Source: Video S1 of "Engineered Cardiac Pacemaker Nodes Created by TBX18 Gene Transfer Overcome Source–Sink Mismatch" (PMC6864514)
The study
The authors transduce neonatal rat ventricular myocytes with adenovirus carrying GFP (control) or the transcription factor TBX18 (with ZsGreen), form spheroids of about 1000 cells, and study their spontaneous activity, alone or with an added layer of untransduced ventricular myocytes.

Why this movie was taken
It belongs to a set of four (GFP or TBX18 spheroids, each alone or in coculture) used to follow calcium in individual cells. This one is most likely control GFP spheroids alone, but the condition is not labelled and TBX18 spheroids alone cannot be excluded. Spheroids were plated on day 3 and loaded on day 9 with Rhod-2 AM, a calcium dye (grey, brighter when calcium rises). One panel; numbered yellow spots 1–5 appear to mark selected regions of interest. Recording was at 67 frames per second; no clock is printed, and playback speed and repeated frames are uncertain. The scale bar is probably 100 µm, as in the matching figure.

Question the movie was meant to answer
How does calcium change over time in different cells of the culture, and how does the timing compare between the marked regions?

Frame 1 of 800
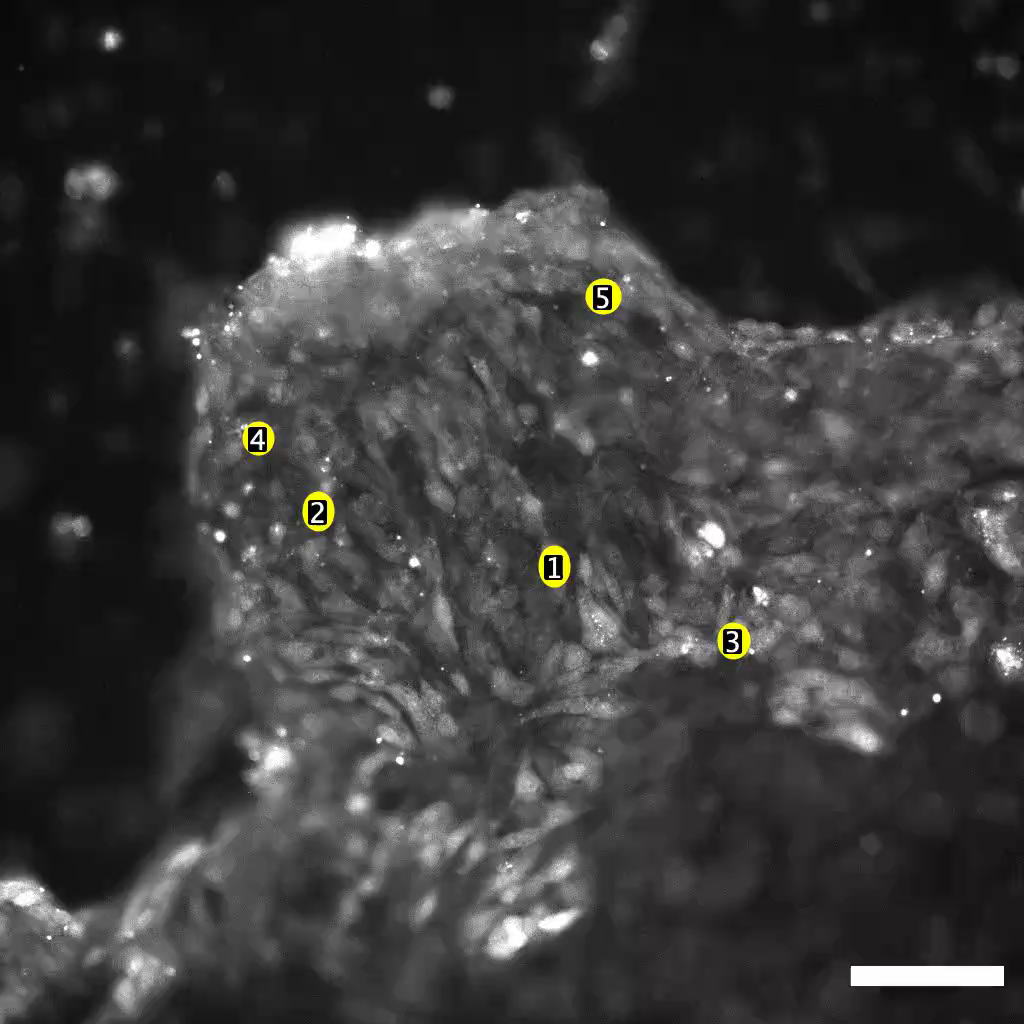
Neonatal rat ventricular myocytes that were packed into spheroids have, by day 9, spread and apparently merged into a continuous tissue. It has a rounded lobe several hundred micrometres across, if the bar is 100 µm, joined to neighbouring sheets. Elongated cells lie side by side in the lobe's interior and curve into bundles at its lower margin; some may be fibroblasts, which commonly accompany these preparations.

In beating myocytes generally, an action potential opens L-type calcium channels, and the entering calcium triggers a larger release from the sarcoplasmic reticulum through ryanodine receptors. SERCA and the sodium–calcium exchanger then clear it. Gap junctions pass the depolarisation on, so coupled cells fire nearly together, while poor coupling or competing pacemaker sites would separate them in time. Comparing Rhod-2 at the five regions, spread over the lobe and its junction with the adjoining sheet, tests which of these holds here.

The tissue is loaded with dye and most of it is moderately dim, consistent with rest between beats, but one frame cannot establish that. The brightest patches at the upper rim and lower clusters could reflect thicker tissue, heavier dye loading or sustained high calcium, and the small, rounded bright bodies are probably dying cells or debris.

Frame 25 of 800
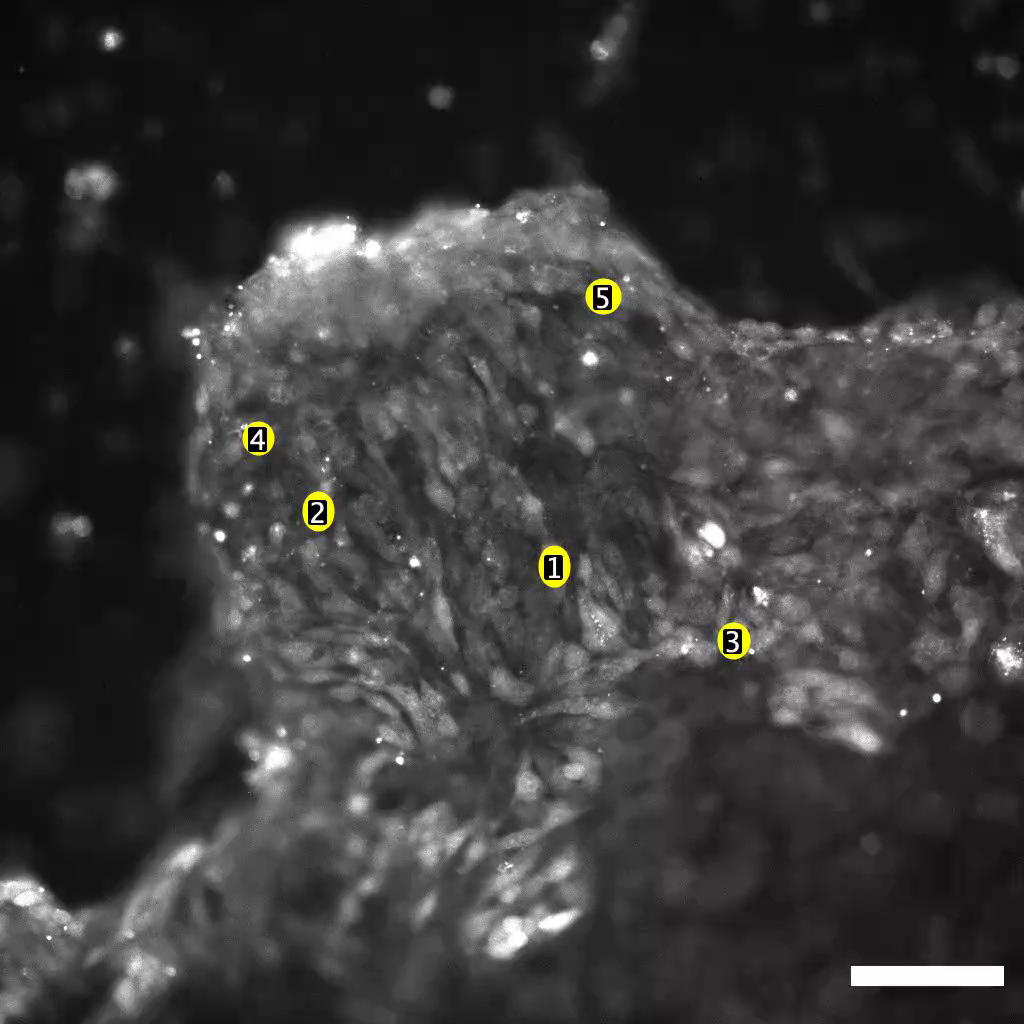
The tissue is not beating as a whole, but individual cells are already handling calcium on their own. Several start with raised Rhod-2 that drains away over about 0.3 s, if each frame is one exposure: one in the adjoining sheet falls by about 16%, and so does a blurred one in the out-of-focus strip below the lobe, while most other cells stay level. These are probably the tails of rises that began before recording. One small spot beside region 4 also rises by several per cent near frame 9 and falls again.

SERCA and the sodium–calcium exchanger would clear cytosolic calcium on this timescale in myocytes. Because neighbouring cells do not fall together, this is not the end of one shared beat. It fits separate releases in separate cells, although the brightness alone does not say whether an action potential caused them.

No bundle visibly shortens. The brightest rim and lower clusters hold steady, so thick tissue, heavy dye loading or sustained high calcium all remain possible there.

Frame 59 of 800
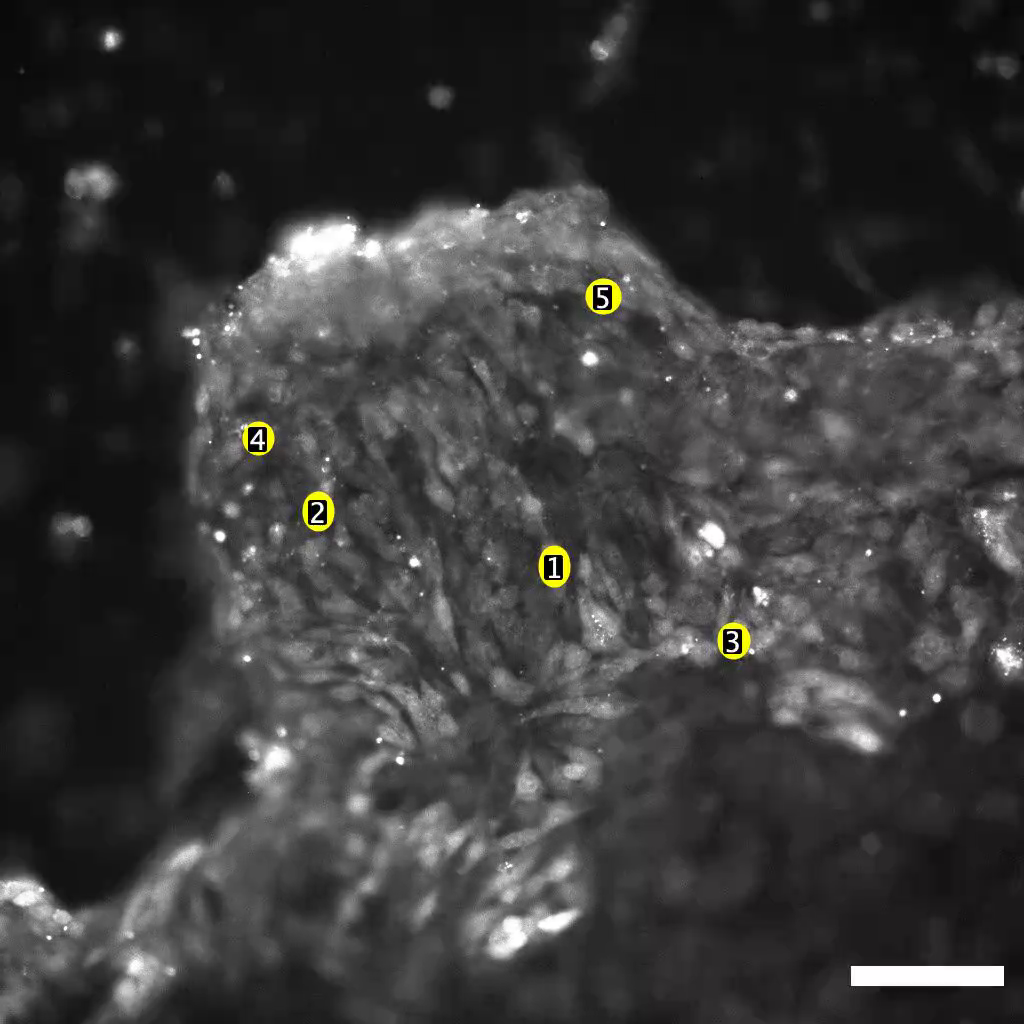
Single cells release calcium independently while the tissue as a whole stays between beats. About 17 small spots, each roughly cell-sized, rise by 6% or more in this half second, if each frame is one exposure. The strongest, in the out-of-focus strip below the lobe, climbs about 28% and peaks near frame 49. Others peak in the sheet near frames 37 and 57, and a spot beside region 2 rises about 8% near frame 39. Their peaks are scattered, and the average signal of the lobe and the sheet hardly moves.

In coupled myocytes an action potential would raise calcium in neighbours almost together. Here each rise stays local, which suggests spontaneous release from the sarcoplasmic reticulum, or action potentials in cells too poorly coupled to recruit their neighbours. Some of the active cells could also be non-myocytes.

No bundle shortens visibly. The pause in shared beating reaches almost 0.9 s, so any tissue-wide rhythm would be slower than about 70 beats per minute.

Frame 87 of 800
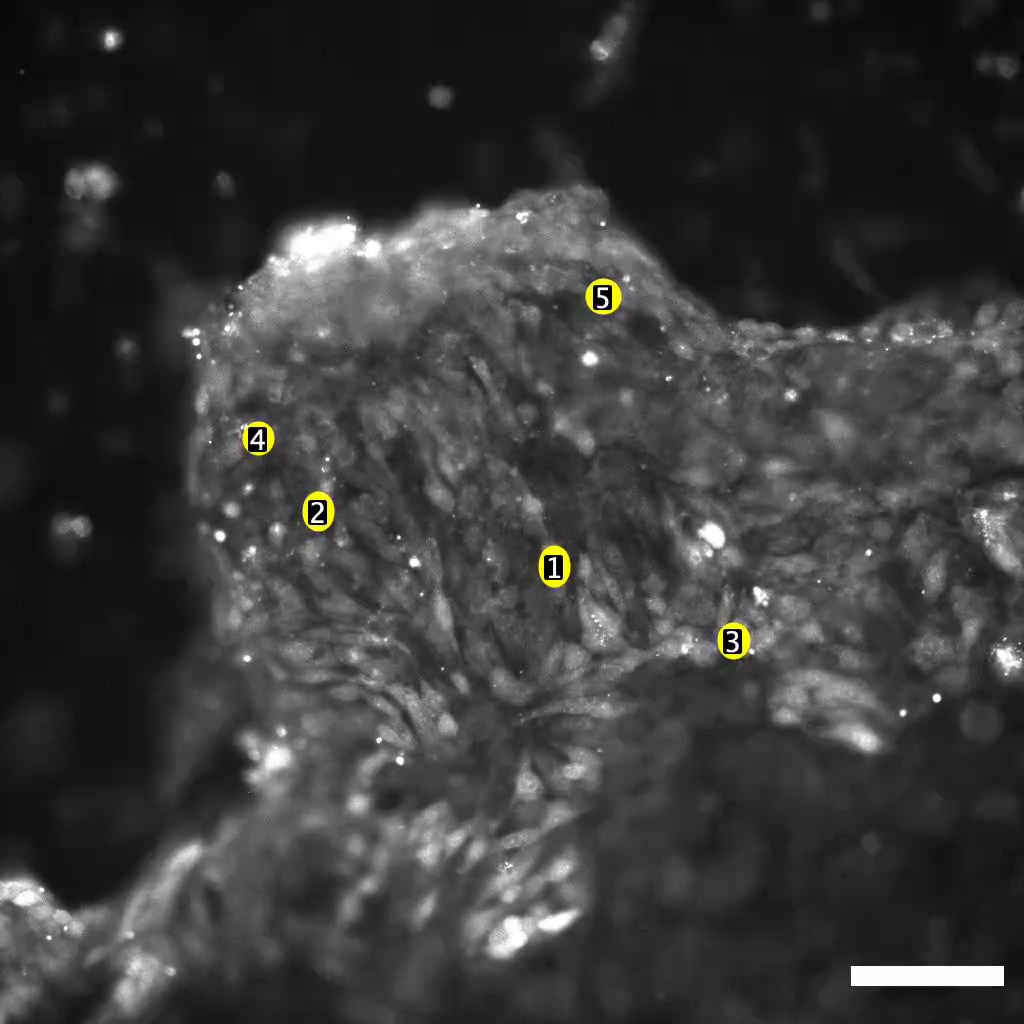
More cells take their own turns. About 17 local Rhod-2 rises occur here, half of them in the adjoining sheet, where two cells far beyond region 3 each rise about 15% but peak near frames 63 and 81, roughly 0.27 s apart if each frame is one exposure. Spots beside regions 5 and 3 rise by several per cent near frames 75 and 79. None spreads through the lobe or sheet, so these cells are active without a shared trigger.

The small cell in the curved bundle at the lobe's lower margin begins a clear rise at the end, gaining close to 20% in about 0.1 s while the cells beside it stay level. In the strip below the lobe, the raised signal shifts along an elongated blurred area between frames 77 and 87. That would suit a wave in which each release site triggers the next by diffusion of calcium, but two adjoining cells firing in turn could look the same through the blur.

No bundle shortens visibly. With about 1.3 s recorded, any shared rhythm would be slower than roughly 46 beats per minute.

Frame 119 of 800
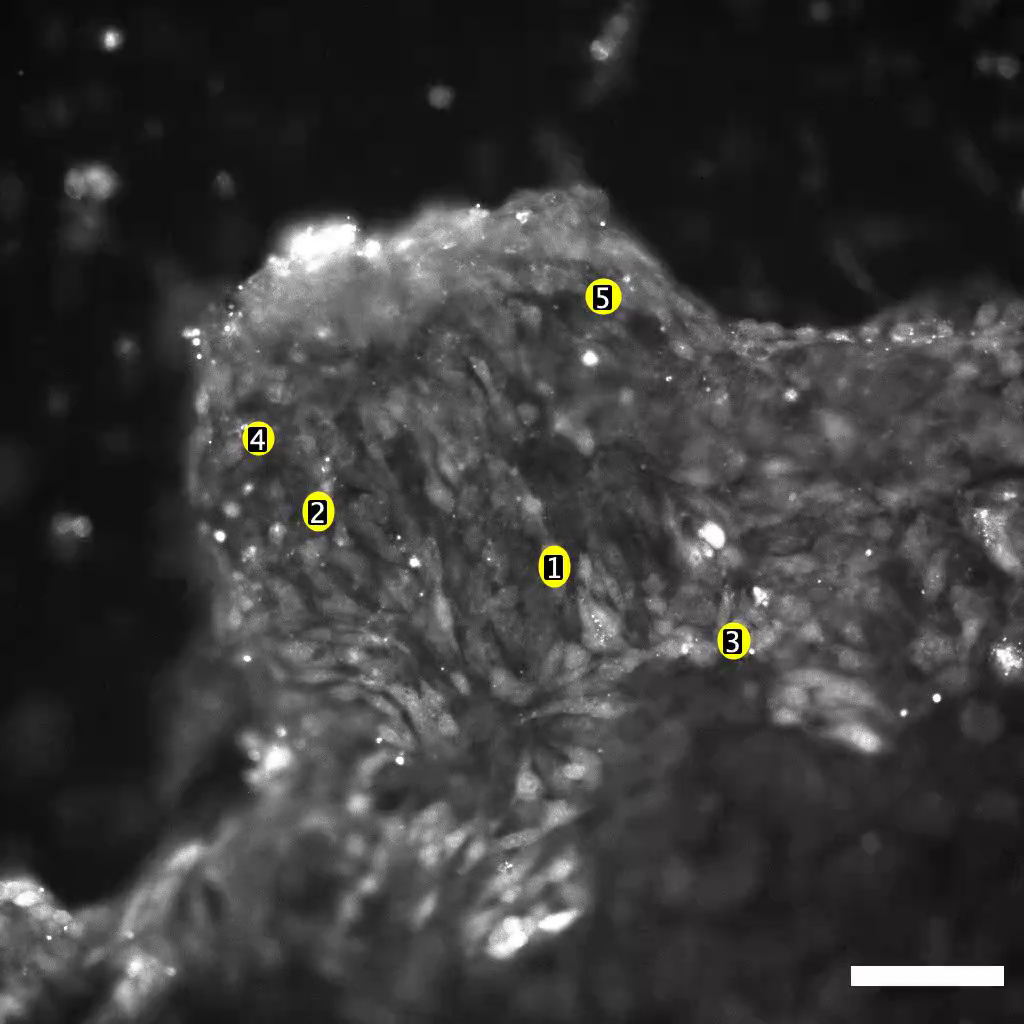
The small cell in the curved lower bundle completes a local calcium transient. Its Rhod-2 peaks near frame 89, about a fifth above rest, falls halfway in roughly 0.12 s if each frame is one exposure, and is nearly level by frame 119. SERCA and the sodium–calcium exchanger would probably clear calcium this fast. The cells pressed against it hold steady, so it recruits no visible neighbour.

It is one of about 14 such rises in this interval. An elongated, blurred cell in the strip below the lobe rises about 24% and decays much more slowly. Spots beside regions 1 and 2 rise 8–9% near frames 101 and 103, and one beside region 4 about 10% near frame 115. A single near-coincidence between regions 1 and 2 does not show that they are coupled, because cells between them stay level.

Spontaneous sarcoplasmic reticulum release and action potentials in poorly coupled cells both remain possible, and some of the cells may not be myocytes. No bundle shortens, and with 1.8 s recorded any tissue-wide rhythm would be slower than about 34 beats per minute.

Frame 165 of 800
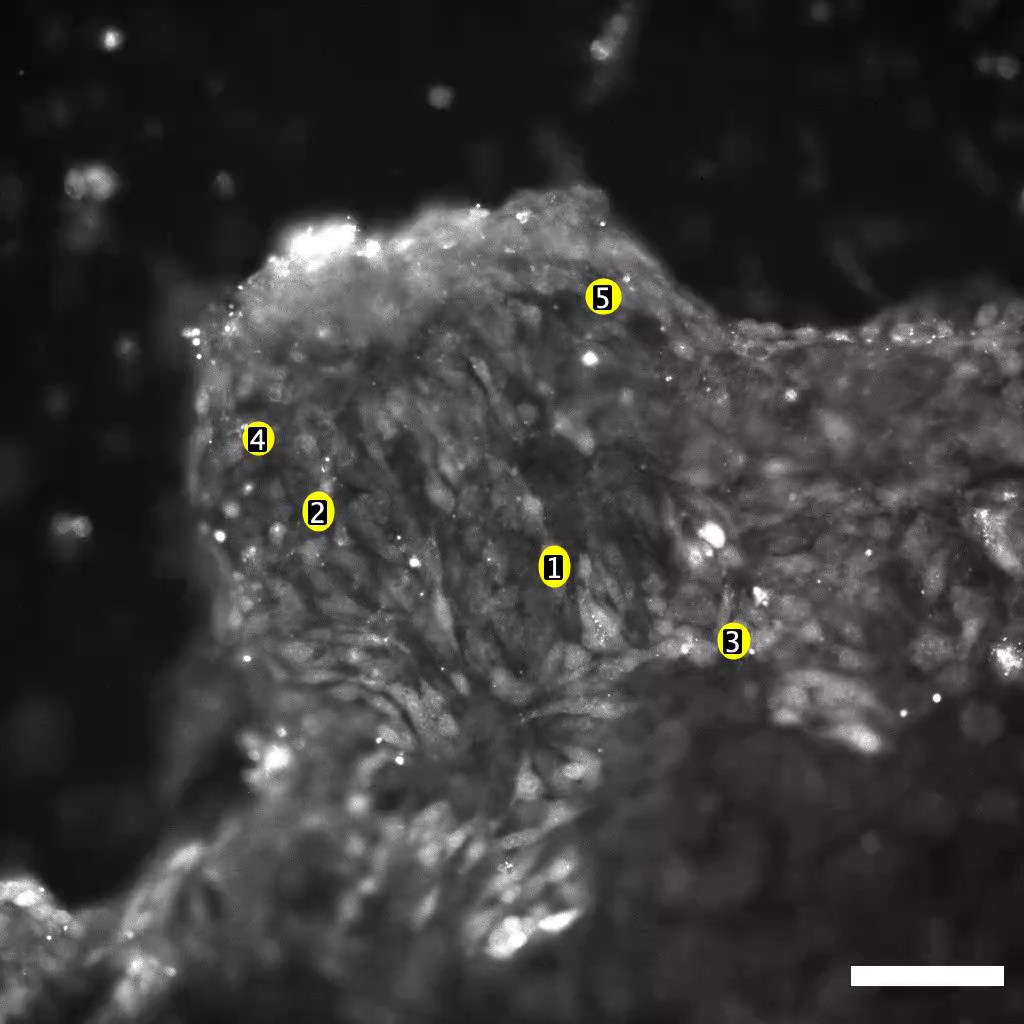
The cells continue to fire singly. One cell in the sheet beyond region 3 rises again, about 13% near frame 131, roughly 1 s after its previous rise if each frame is one exposure, so at least this cell repeats rather than releasing calcium once. A cell nearer region 3 rises near frame 127, spots beside regions 2 and 3 near frame 121, and others in the out-of-focus tissue below the lobe near frames 129 and 143. About 15 local rises are seen, and none grows into a wave across the tissue.

The small cell in the curved lower bundle stays low, so cells differ in how often they fire. Such unequal, independent timing suggests that each cell's own store refilling and release, or its own weak pacemaker, sets its rhythm.

No bundle visibly shortens. With about 2.5 s recorded, any regular tissue-wide beat would be slower than roughly 25 per minute. Neither this nor the local activity identifies GFP or TBX18 cells.

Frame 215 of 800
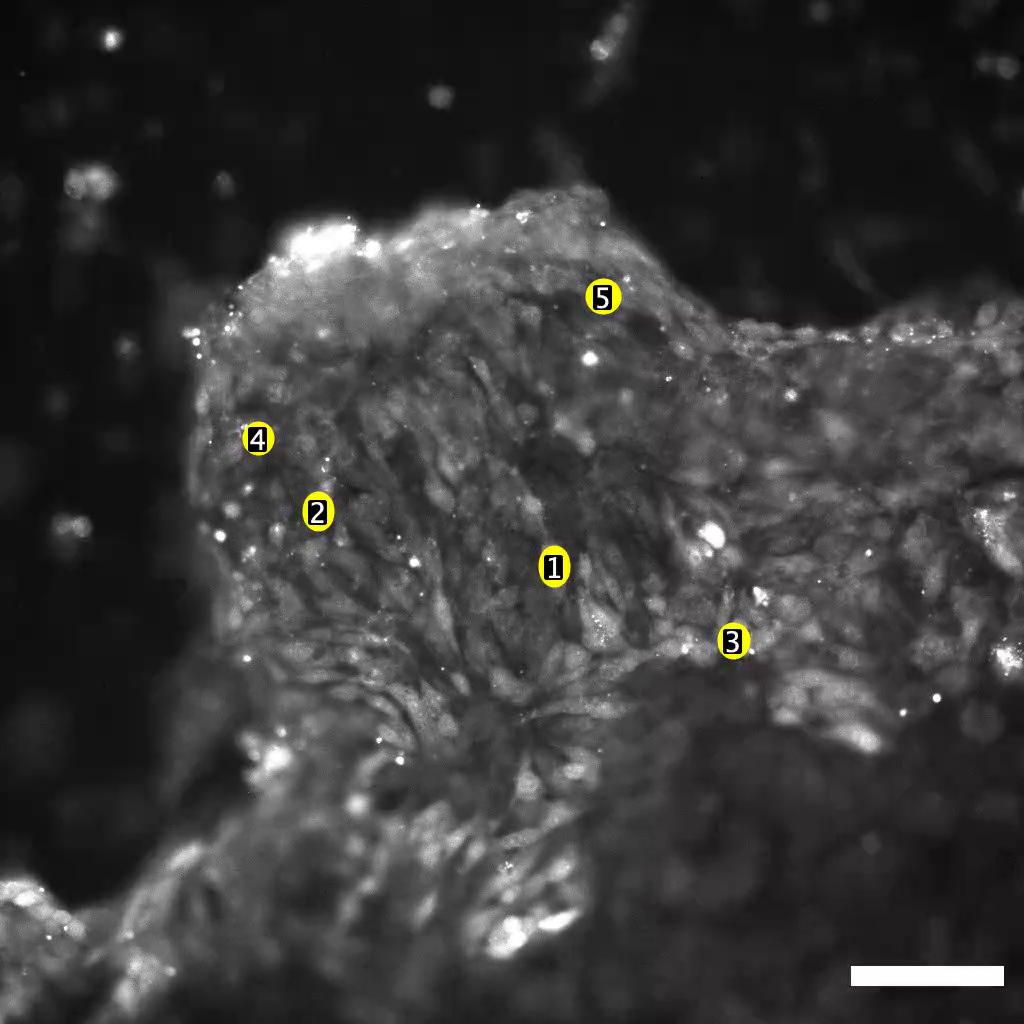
Calcium keeps rising in scattered single cells, with about 23 local events across the lobe, the sheet and the tissue below. A blurred cell in the strip below the lobe gains about 25% and peaks near frame 171. A cell in the sheet repeats near frame 189, about 1.6 s after its earlier peak if each frame is one exposure. Two different spots beside region 4 rise 9–10%, near frames 167 and 203, so even cells within a few tens of micrometres of each other do not share their timing.

One small, rounded cell in the out-of-focus tissue just below the lobe begins to brighten at the very end, by about 6% so far. Its neighbours hold level.

Each release probably supplies too little current to depolarise the resting tissue around it, or reaches neighbours through too few gap junctions. No bundle shortens, and with 3.2 s recorded any tissue-wide rhythm would be slower than about 19 beats per minute.

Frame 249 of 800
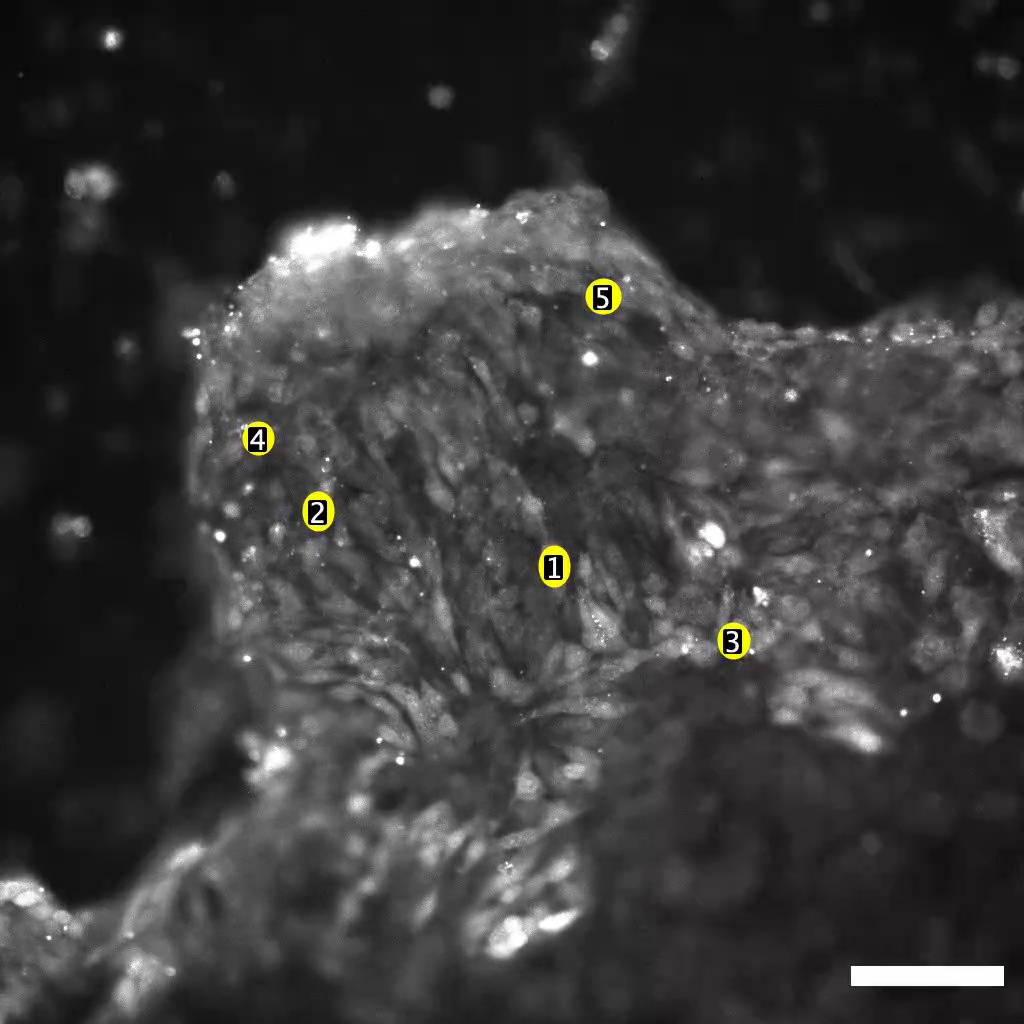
The small, rounded cell below the lobe completes its calcium rise. Rhod-2 peaks near frame 223, more than 20% above rest, falls halfway in about 0.2 s if each frame is one exposure, and is close to level by frame 249. This is somewhat slower than the small cell in the curved bundle, which could reflect weaker SERCA uptake, a non-myocyte or simply blur. A second blurred spot some 65 µm away peaks at the same moment. That pair may share a trigger, but one coincidence among many scattered events could also be chance.

About 17 local rises occur in all. A cell between regions 1 and 3 rises about 14% and a spot beside region 5 about 9%, both near frame 221, while another in the sheet follows near frame 231. The rest of the lobe stays level, so these peaks do not form a shared beat.

No bundle shortens. With 3.7 s recorded, any regular tissue-wide rhythm would be slower than about 16 beats per minute.

